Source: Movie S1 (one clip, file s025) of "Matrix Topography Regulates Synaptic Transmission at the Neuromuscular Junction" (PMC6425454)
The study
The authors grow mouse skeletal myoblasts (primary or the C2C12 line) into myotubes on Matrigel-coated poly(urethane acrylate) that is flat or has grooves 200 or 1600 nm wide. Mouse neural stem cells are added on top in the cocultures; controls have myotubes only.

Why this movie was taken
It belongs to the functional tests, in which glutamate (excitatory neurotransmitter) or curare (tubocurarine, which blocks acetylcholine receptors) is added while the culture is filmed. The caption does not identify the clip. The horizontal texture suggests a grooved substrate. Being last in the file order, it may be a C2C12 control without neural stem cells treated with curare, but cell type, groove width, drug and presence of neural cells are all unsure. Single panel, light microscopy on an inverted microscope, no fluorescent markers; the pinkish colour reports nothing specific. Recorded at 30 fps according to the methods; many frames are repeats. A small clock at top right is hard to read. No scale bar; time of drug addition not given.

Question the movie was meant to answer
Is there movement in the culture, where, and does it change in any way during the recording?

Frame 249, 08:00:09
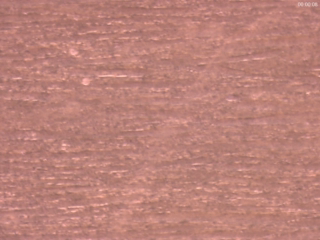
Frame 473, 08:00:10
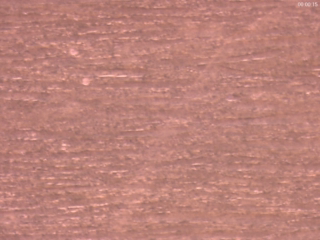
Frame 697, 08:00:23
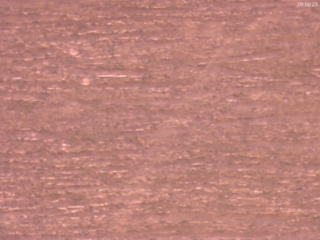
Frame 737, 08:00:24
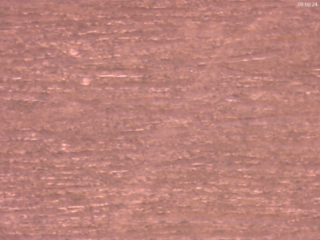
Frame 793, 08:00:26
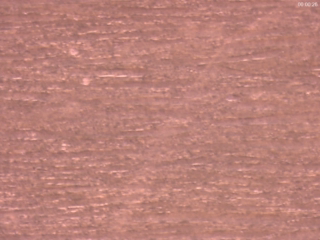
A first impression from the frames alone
One fibre strengthens while slowing, then nearly doubles its rate with no loss of strength. Seen in the frame-by-frame notes: beats start weak at 1.4 to 1.7 s intervals, reach full size by about 12 s as the interval lengthens to about 2 s, then quicken steadily to 1.0 to 1.2 s while staying full size. Rest-dependent refilling of the sarcoplasmic reticulum could explain the first phase, since longer rests would give larger beats. It does not explain the second, because rests halve and strength holds. Strength and interval therefore follow a different path on the way down and on the way up. Inference: a slower variable in this one fibre, such as calcium store load, myosin light chain phosphorylation (staircase potentiation) or membrane potential, may change over tens of seconds. The acceleration starts before the stir at about 32 s, so the stir did not start it.

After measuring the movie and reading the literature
One muscle fibre warms up, then speeds up
In a one-minute film of cultured muscle, one of three twitching sites begins with six small uneven twitches, reaches full size by 12 seconds, and then nearly doubles its rate while each twitch becomes briefer and loses only about a tenth of its height.

This rests on one of three beating sites in one film, and 0 of 5 other films opened shows the full course. No mechanism was tested: that needs calcium or voltage recording, inhibitors and a vehicle control.

The site is a small spot near the bottom margin, twitching far above the noise of a blank region. It starts with six weak, uneven twitches. All six are smaller than any of the five twitches between 12 and 20 s, and five of six are smaller than any of the 35 later ones. At matched rest intervals, four early beats lie below fourteen later ones, and the pattern is the same at half scale. Site B is not weak early; site A grows too, possibly through aliasing, so it is not a clean control. The early slowing is slight, with a dip at 8.5 s, so "strengthens while slowing" overstates it.

From 12 s the interval falls from 1.84 to 1.10 s on average. The trend is already present before the stir, though on five intervals against five and on windows chosen afterwards. Both neighbours slow slightly, which argues against warming or fluid (inference).

Height nearly holds. A template measure falls 30% in step with interval, but equal simulated beats fall almost as much, leaving a true loss of about 10%. A pooled fit agrees. The first reader was right that early and late beats do not lie on one strength-interval curve.

The reader missed that late twitches are briefer. The width-interval link, 0.69, or 0.42 with a fixed window, was not reached in 60 constant-width simulations. Pooled width is 0.38 s, then 0.47, 0.35 and 0.31 s, so it does not fall steadily from 12 s, and the weak early beats were brief as well. Whether output per beat falls is inference.

The likeliest account is a site settling into spontaneous activity with a drifting pacemaker. Film s022 shows one silent site starting up with growing twitches at a steady rate, which supports start-up only. Four films have too few distinct frames to test.

The source paper scores contraction in six regions and reports frequency or number; neither Figure 8 nor Figure S6 shows a single-site course. The nearest paper opened, PMC5095645, describes spontaneous, voltage-sensitive myotube firing but no twitch mechanics. What is left as new is the sequence in this one site, a modest lead. The next test is full-rate imaging of many start-ups with calcium, asking whether duration follows interval while height stays flat.

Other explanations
1. Rest-dependent refilling alone. For: apparent size follows interval after 12 s (template rho 0.80; raw pixel rho 0.54). Against: equal simulated beats show most of that fall; beat-to-beat residuals show no link (rho -0.02); early beats are small after equal rests. About 10% as the full account; it may give the remaining loss.
2. Staircase by light chain phosphorylation or store loading. For: beats grow over about 10 s. Against: 0.6 beats per second is slow for this (established knowledge) and size is erratic. Untestable here. About 15%.
3. Focus, compression or sampling artefact. For: sampling does create the later apparent decline. Against, for the early weakness: contrast and frame noise are steady after frame 25; site B is 15.3 early and 15.1 at 12-20 s; simulation predicts no such deficit. Not against: site A also grew, 10.3 to 11.1 to 15.1 over the minute, possibly aliasing at 0.5 s beats, so it is not a clean control. About 8% for the early phase.
4. Warming, light or added fluid. Against: quickening is seen before 31 s and 2 of 2 neighbours slow slightly. No vehicle control. About 7%.

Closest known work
Nearest opened: PMC5095645 (passages). Rat myotubes fire spontaneous action potentials and bursts; depolarising one raises the rate of small subthreshold potentials. Same: spontaneous, voltage-sensitive activity. Differs: no twitch height, width or interval over time. Left as new: only the sequence of height, rate and width in this one site.
PMC6190753 (opened, passages): mouse myotubes without nerves contract through spontaneous calcium and voltage changes; differs: maturation over weeks, no beat-by-beat mechanics.
PMC10427763 (opened, passages): twitch amplitude and timing in light-driven myotubes; training makes twitches faster; differs: imposed rate, days.
PMC5931225 (opened, passages): post-tetanic potentiation in adult mouse muscle; cites staircase work; differs: whole driven muscle. Its staircase leads PMC4242813 and PMC3581688 were not open.
PMC4413957 and PMC8297763 (abstracts only): heart muscle shows phased force change after a rate change, and a heart model shows faster relaxation at high rate; same: rate-linked change; differs: cardiac, driven.

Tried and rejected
Against my reading: (a) Gradient displacement was under 0.1 pixel and showed the early/late contrast (0.04 against 0.07) but only weak interval links. (b) A second spot at the same site was weak early (0.72 against 1.16) but unrelated to interval later (rho -0.02). (c) Single-beat Gaussian heights were noisy (late rho -0.25, P=0.14), and early heights averaged 2.93 +/- 0.74, one at 6.1 with an error of 6.9. (d) The narrowing link fell from 0.69 to 0.42 with a fixed window, and the width at 20-31 s is not below that at 12-20 s.
Rejected: reading the later fall in template size as true weakening; treating the waxing of the 0.5 s fibre, and of one in s022, as real (aliasing). In the other films slow shifts and undersampled traces were not used. Refiltering did not help: most discarded frames were exact or near-exact repeats.

